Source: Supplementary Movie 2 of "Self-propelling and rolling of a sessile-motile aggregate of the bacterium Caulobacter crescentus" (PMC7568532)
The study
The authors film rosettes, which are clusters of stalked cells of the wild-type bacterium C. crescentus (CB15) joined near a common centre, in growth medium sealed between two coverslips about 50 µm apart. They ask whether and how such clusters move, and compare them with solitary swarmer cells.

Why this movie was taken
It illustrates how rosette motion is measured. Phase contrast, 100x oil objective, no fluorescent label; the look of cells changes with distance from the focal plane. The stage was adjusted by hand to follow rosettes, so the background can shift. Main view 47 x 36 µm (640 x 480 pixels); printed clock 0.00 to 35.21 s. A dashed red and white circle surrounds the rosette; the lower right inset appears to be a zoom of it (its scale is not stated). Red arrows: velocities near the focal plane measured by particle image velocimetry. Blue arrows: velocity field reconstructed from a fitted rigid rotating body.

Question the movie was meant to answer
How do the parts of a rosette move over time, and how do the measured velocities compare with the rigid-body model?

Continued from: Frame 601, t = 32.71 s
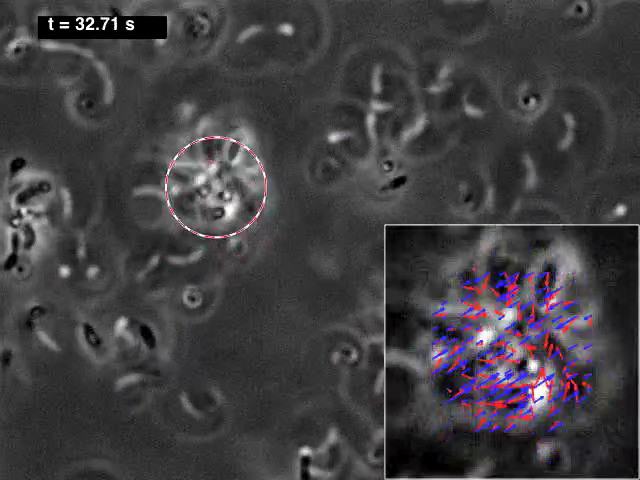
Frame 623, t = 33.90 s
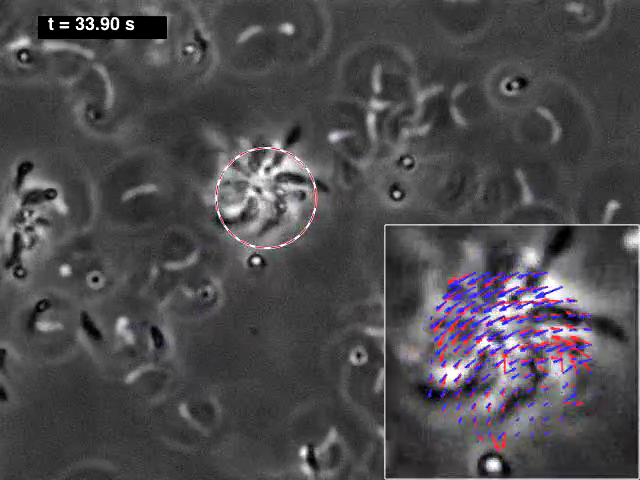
The rosette breaks its stall with travel rather than steady spin: net flagellar thrust has probably returned while in-plane torque stays weak. It moves about 3.7 µm to the right past solitary neighbours that stay put, so this is real displacement. The speed is roughly 4 µm/s until about 33.6 s, then falls to about 1.5 µm/s. A curved cell pair at the lower left keeps almost the same angle from 33.58 s onward.

Earlier, an end-on cell below the hub shifts toward the lower left, and radial spokes around a bright hub then replace the end-on profiles. In the three-dimensional model of this rosette (Supplementary Movie 3) its axis tips by about 30-35° as it sinks from about 3 to just over 1 µm above the glass, so the colony is rolling back onto the surface, with some refocusing.

Ahead of the colony, a rod-shaped neighbour becomes end-on, so it may be pivoting in the colony's flow or by itself.

The long, parallel rigid-body vectors at 33.36 s do not describe the path, since the vectors are relative to the tracking circle, and they also miss the scattered measurements. Now both fields share a leftward sweep along the top and a slow lower rim, but they disagree on the right flank.

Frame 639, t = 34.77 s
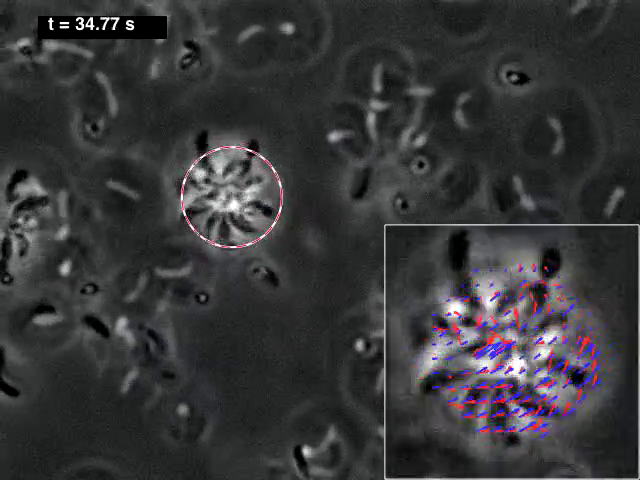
The rosette turns back on its course while its counterclockwise spin resumes: its heading swings from right, through up, to left and then down-left, and it ends about 2.5 µm left of its start, at roughly 3 µm/s, past solitary neighbours that mostly stay put. A dark cell at the lower left rim moves steadily around toward the bottom, about 40° in 0.65 s, so the spin is continuous at roughly 60° per second. The heading turns about 160° meanwhile, far more than the body. Thrust fixed in a turning body would bend the path this way but not this quickly, so a tilt that redirects the push, or a changed balance of flagellar forces, is probably involved.

Two long cells at the upper right and right give way by 34.23 s to short spokes all round the hub. The three-dimensional model of this rosette (Supplementary Movie 3) has the axis swinging about 50° and the colony settling to within about 1 µm of the glass, so this is a roll, with later refocusing contributing.

At 34.23 s the rigid-body field grows into long vertical vectors on the right flank; failed tracking as profiles change could explain them. Now both fields share upward motion on the right flank and sideways motion along the bottom, but scattered measured vectors at the top are missed.

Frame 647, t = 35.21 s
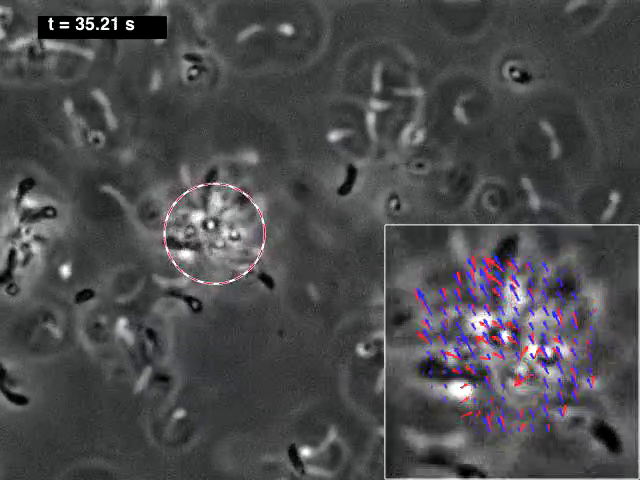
The rosette ends the movie with strong thrust and counterclockwise spin together. It moves about 3 µm down and slightly left in 0.44 s, slowing from roughly 9 to 6 µm/s, while solitary neighbours stay put. Its heading continues the counterclockwise bend, from left to down, as flagella fixed in the turning body would help to produce. The dark cell at the upper right rim swings to the top, about 25° in all and two-thirds of the fast rate seen near 7-11 s.

The right-flank end-on cell, however, barely changes angle before fading, and end-on profiles near the hub replace spokes by 35.10 s. The colony is probably tilting or lifting slightly too, though refocusing also alters its neighbours.

A previously end-on cell below the colony now looks elongated, perhaps pivoting in its flow.

The rigid-body field points left at 34.88 and 34.99 s, then upward, unlike the mainly downward travel. This is no contradiction, because the vectors describe motion relative to the tracking circle, which follows the colony down. Now the measured vectors broadly share its up-left direction but scatter at the lower left, and agreement is among the poorest of the movie; changing profiles probably spoil the tracking.

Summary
A *Caulobacter* rosette is a three-dimensional colony whose stalked cells are held together at their tips, probably by holdfast adhesive. Some members, probably predivisional cells, should carry a flagellum at the free outer pole. Their uncoordinated pushes would add up to one net force and torque. No flagellum is resolved, so this is inferred from motion past neighbours that mostly stay put. The rosette turned counterclockwise at about 70° per second at first and 60-90° per second from 7 to 14.7 s, while travelling at up to about 4-5 µm/s along curved paths. It paused, with small clockwise slips, near 1.6-2.9 s and 5.9-7.0 s, and stalled near 15-16.7 s. Travel and spin then returned unequally, with rocking at 20-22 s. Clear clockwise turns came at 23.4-24.1 s (30-35°) and 31.84-32.27 s (about 20°), each followed by renewed counterclockwise spin, which ran on to the end of the movie after 33.9 s. Spokes repeatedly gave way to end-on profiles. The authors' three-dimensional model of the same rosette (Supplementary Movie 3) shows why: the body rolled through large angles, mostly about 1 µm above the glass, and rose to 3-4 µm near 23.5-25 s and about 3 µm near 31.6-33 s.

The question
Partly answered. The parts mostly move as one body, which spins about the viewing axis and also rolls in its direction of travel, at roughly half the rate expected for rolling without slip. The drawn velocities describe motion relative to the tracking circle, not past the glass. Their slow point and sudden parallel bursts therefore reflect slips of the circle, and their lengths do not follow the colony's speed. Within a frame, measured and rigid-body directions usually agree well, better in the first two thirds of the movie than in the last. The model often reduces the motion to one direction and misses sideways or vertical motion at the rim. It does worst where neighbours overlap (18.65 s), cell profiles change (25.19 s, 32.71 s, 35.21 s) or the stage moves (31.62 s, 32.60 s). One focal plane cannot separate cell flexing from tracking error.

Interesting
First, the two clearest clockwise turns came when the rosette was about 3-4 µm off the glass, whereas the earlier slips came at 1-2 µm. A motor may switch, or loss of grip may alter how torque becomes motion. Confidence is moderate for the pattern, low for the cause. Labelled flagella, and mutants that cannot switch or rotate their motors, filmed at known heights, would test this.

Second, the heading turned almost in step with the body at 7-14.7 s (about 600° against 550°), but about twice as fast at 27-31 s, and against it at 19-20 s. Thrust may be fixed in the colony until the set of active flagella, or the roll, changes. Confidence is moderate. Three-dimensional tracking with a few marked cells could compare force direction in the body's own frame before and after each change.

Third, some nearby cells drifted or pivoted (near 10, 14, 18 and 27 s), while a second cluster stayed put near 32 s. A motile rosette may stir its surroundings, perhaps aiding nutrient supply. Confidence is low, since these cells may swim or pivot on their own. Tracer beads around motile and flagellum-less rosettes would tell.

